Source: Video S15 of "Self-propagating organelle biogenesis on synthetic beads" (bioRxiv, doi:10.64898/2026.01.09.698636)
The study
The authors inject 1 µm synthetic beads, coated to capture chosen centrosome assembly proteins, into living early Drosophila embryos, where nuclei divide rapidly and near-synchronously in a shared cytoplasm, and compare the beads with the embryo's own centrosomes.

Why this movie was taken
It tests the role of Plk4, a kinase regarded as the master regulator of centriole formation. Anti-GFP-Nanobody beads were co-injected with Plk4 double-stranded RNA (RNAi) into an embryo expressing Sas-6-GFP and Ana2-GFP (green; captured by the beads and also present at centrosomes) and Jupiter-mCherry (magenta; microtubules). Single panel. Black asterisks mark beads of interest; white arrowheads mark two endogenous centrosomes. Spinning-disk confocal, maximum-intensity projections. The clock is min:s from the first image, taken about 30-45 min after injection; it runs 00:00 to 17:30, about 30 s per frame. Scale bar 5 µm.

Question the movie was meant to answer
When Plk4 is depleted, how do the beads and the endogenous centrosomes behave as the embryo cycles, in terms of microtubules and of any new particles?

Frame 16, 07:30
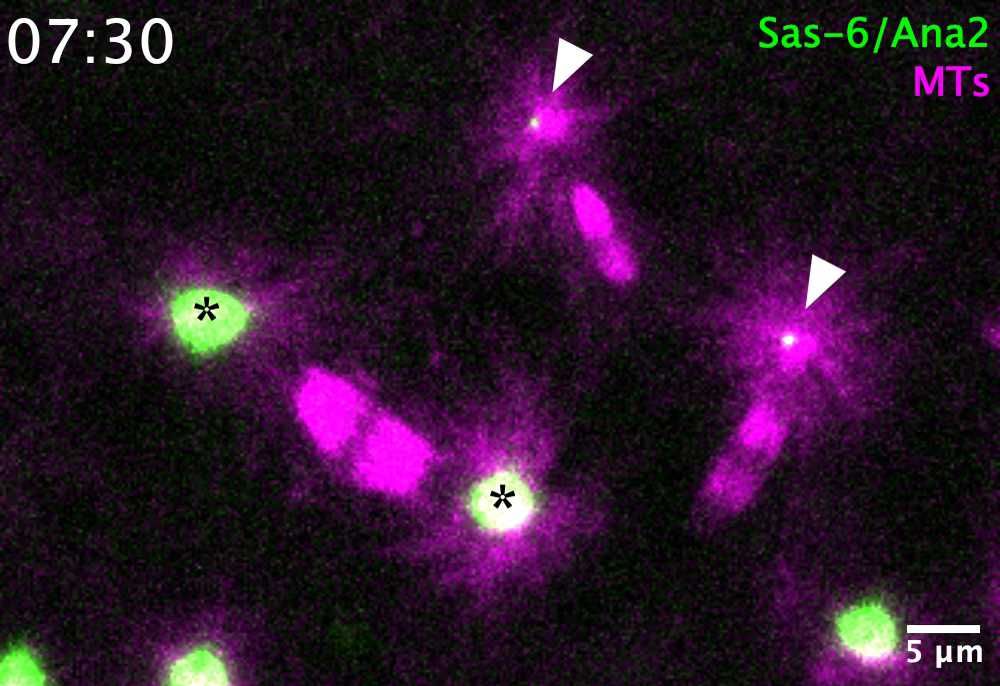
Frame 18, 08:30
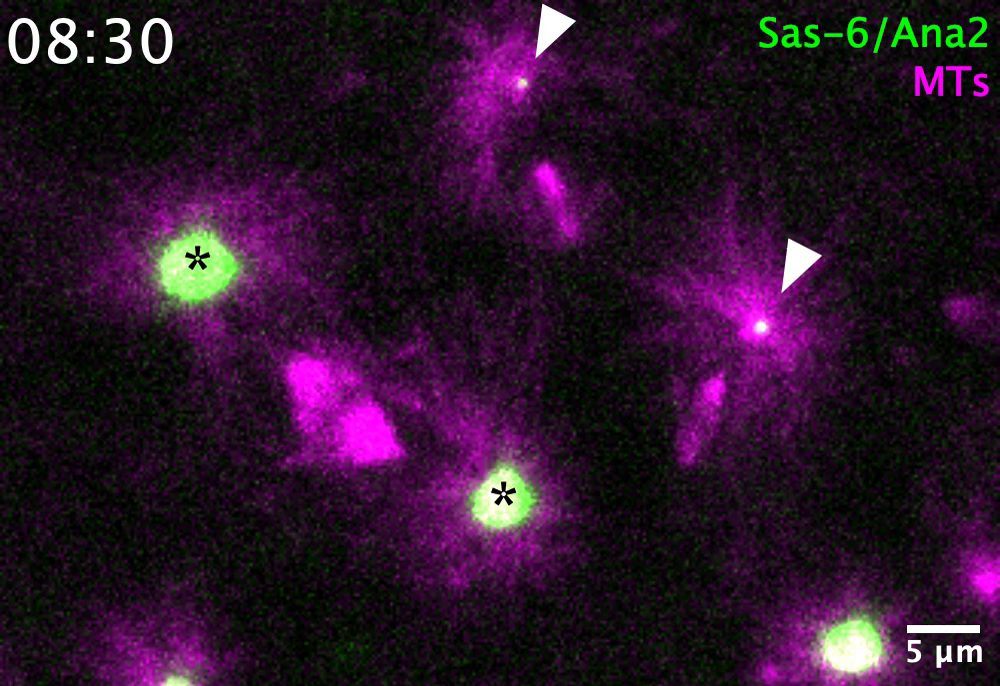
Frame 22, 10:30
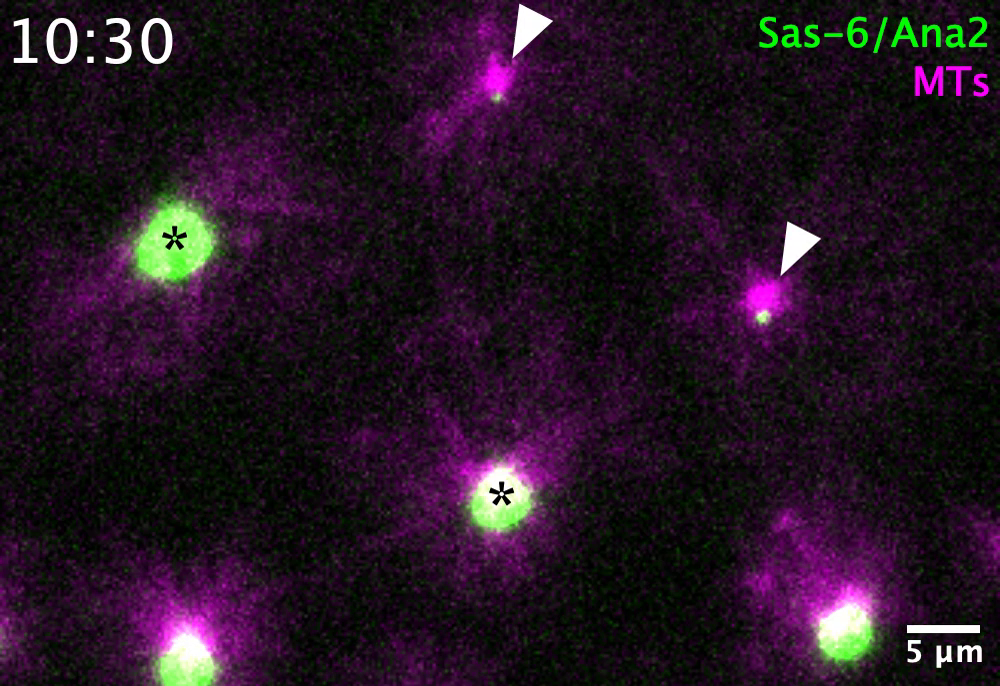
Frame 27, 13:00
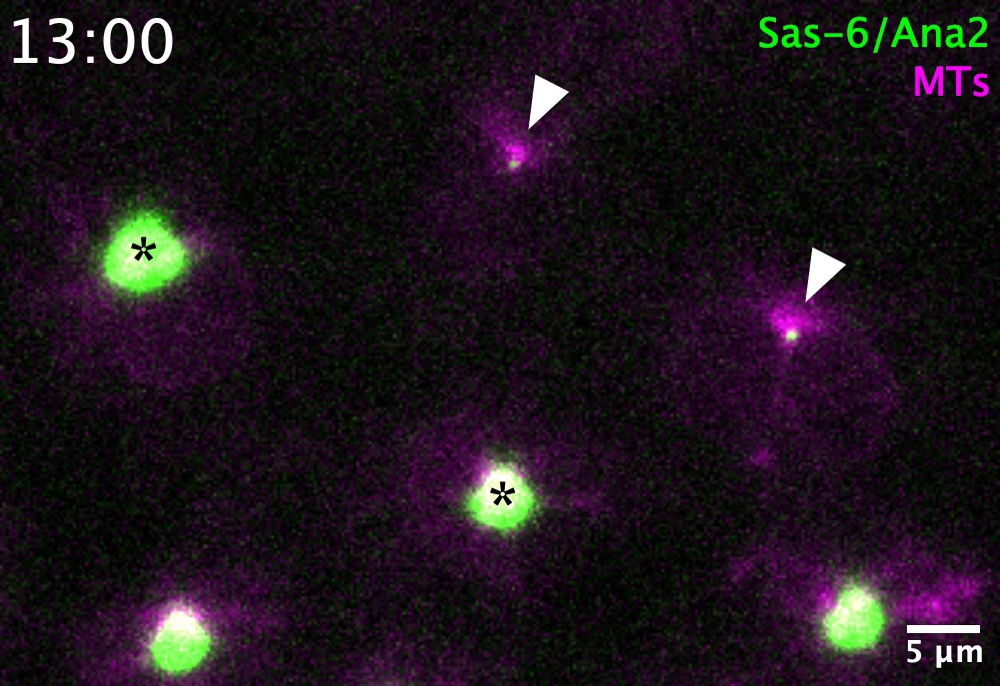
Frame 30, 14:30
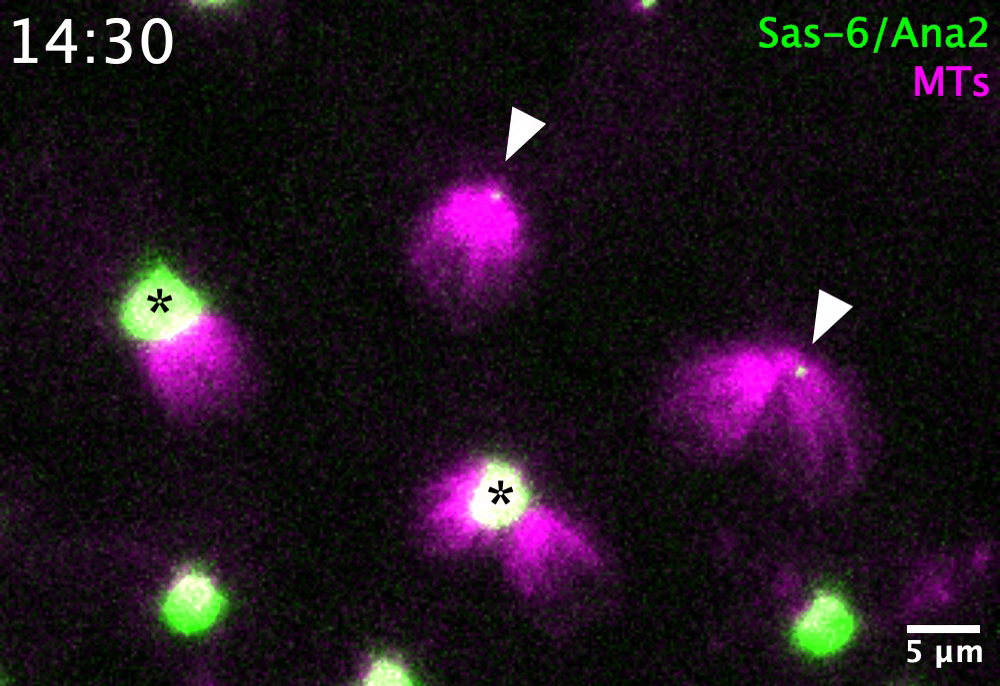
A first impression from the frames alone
The nucleus count balances if two daughters left without an organiser are adopted by the lower centrosome and the right bead. Seen: three spindles divide (one bead-bead, two with one centrosome each). In the next mitosis the four organisers carry six arrays: left bead one, right bead two, upper centrosome one, lower centrosome two. Inference: three divisions give six daughters, two of them born at poles without an organiser, and the two extra arrays match those two orphans. The orphan from the upper spindle would start between the right bead and the lower centrosome; the lower centrosome could even recapture its own sister nucleus. Orphan capture would keep nuclei in the cycle when duplication fails, at the risk of polyploidy. DNA is unlabelled and nuclei from outside the field are possible.

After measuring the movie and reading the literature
One microtubule organiser serving two nuclei in a fly embryo
When centrosome copying was blocked in one filmed fly embryo, 2 of 4 marked organisers (one centrosome, one synthetic bead) each carried two spindle arrays in the next division. They may have picked up nuclei born without an organiser, but no nucleus could be followed, and another nucleus nearby stayed without one.

The adoption idea cannot be tested in this movie: nuclei could not be followed through interphase, the field is not closed, and DNA is unlabelled. What is seen is narrower. In one embryo, 2 of 4 marked organisers, a centrosome and a bead, carried two spindle arrays each.

When Plk4 is depleted, centrioles stop copying and a spindle can have an organiser at only one end. Two of the three whole spindles here did, so two daughters were born without one. In the next mitosis the left bead and upper centrosome carry one array each, the right bead and lower centrosome two. Round Jupiter hazes mark nucleus-sized bodies before spindles form. Two flank the lower centrosome from frame 26, at 32 and 31 against 10-13 in cytoplasm in frame 28. At the right bead only one is resolved.

The first reader's count balances only for chosen organisers. A fourth spindle is cut by the top edge. Later a further centrosome and a nucleus without a visible organiser lie at top right, and an array entering from below joins the right bead's spindle. That top-right nucleus stayed without an organiser about 9-10 um from two, so capture is not universal.

Geometry mildly favours adoption. Extending the telophase axes, the lower centrosome is nearest to the upper orphan in 60-83% of error draws and the right bead nearest to the lower orphan in 78-80%. These are the two organisers with two arrays. But it is a predicted start point. Recapture of a sister, or a nucleus from outside, remains possible. I put adoption of at least one orphan by a non-sister organiser at about 55%.

The clearest addition is the outcome at the lower centrosome: its arrays merge into one spindle with one midzone, 1.6-3.8 times the area of single-array neighbours across five thresholds. Two chromosome sets dividing together is the likely reading, but ploidy is inferred and this is one case. At the bead the arrays stay apart.

The paper already says spindles have one or no centrosome and that one bead forms the pole of two spindles; Figure 5A stops earlier. The nearest work opened, on parthenogenetic D. ananassae, shows shared asters, a rare joint spindle and chromosome sets without asters. New here are only a live Plk4 RNAi case and a centrosome's merged spindle beside a bead's separate ones. Histone-labelled Plk4 RNAi embryos in a wider field would settle who adopts whom.

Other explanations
1. A nucleus from outside the field supplies an extra array: about 30%. For: fourth spindle, top-right pair, array from below. Against: the lower centrosome's two bodies are present from frame 26 with no arrival seen.
2. The lower centrosome recaptures its own orphan sister: about 30%, and this could hold together with adoption of the upper orphan by the right bead. Nearest-organiser draws give it 12-18%, but one chain of dark holes permits the swap.
3. One nucleus with a split array: about 10% for the lower centrosome (two bodies, larger spindle), 25% for the right bead (left body hidden).
4. Overlap in a maximum projection: under 10%; arrays stay with their organisers over many frames.
Rivals can hold for one organiser and not the other, so these do not sum to one.

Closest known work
NEAREST: PMC9910410 (opened), parthenogenetic D. ananassae. A first mitosis with an aster at one pole is inferred to give one daughter with an organiser and one without; in the second mitosis two spindles often share one aster (27.1% + 3.4% of 59 embryos). The authors infer that anastral poles attract a neighbour's aster. One spindle around two chromosome sets (1.7%) and a chromosome set with only short microtubules (10.2%) are also shown. SAME: daughters without an organiser, shared organiser, merged spindle, nucleus left without one. DIFFERS / LEFT AS NEW: a live Plk4 RNAi embryo with several spindles, an organiser that may not be the sister's, and a merged spindle at a centrosome beside separate spindles at a bead.
PMC4046630 (opened, a check, matched passages only): blocking Asl loading stops duplication; those passages do not follow orphan nuclei.
PMC3154958, PMC10911390: search abstracts only.

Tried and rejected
Tracking interphase nuclei as dark discs: failed, missed known nuclei. Nuclear exclusion in green: no usable contrast. Six-for-six arithmetic as evidence: rejected, field not closed. First orphan extrapolation used a shifted upper midzone point for frame 18; redone with corrected points and error draws in a check. Spindle area at one threshold: replaced by five thresholds. Other movies as repeats: none is Plk4 RNAi.

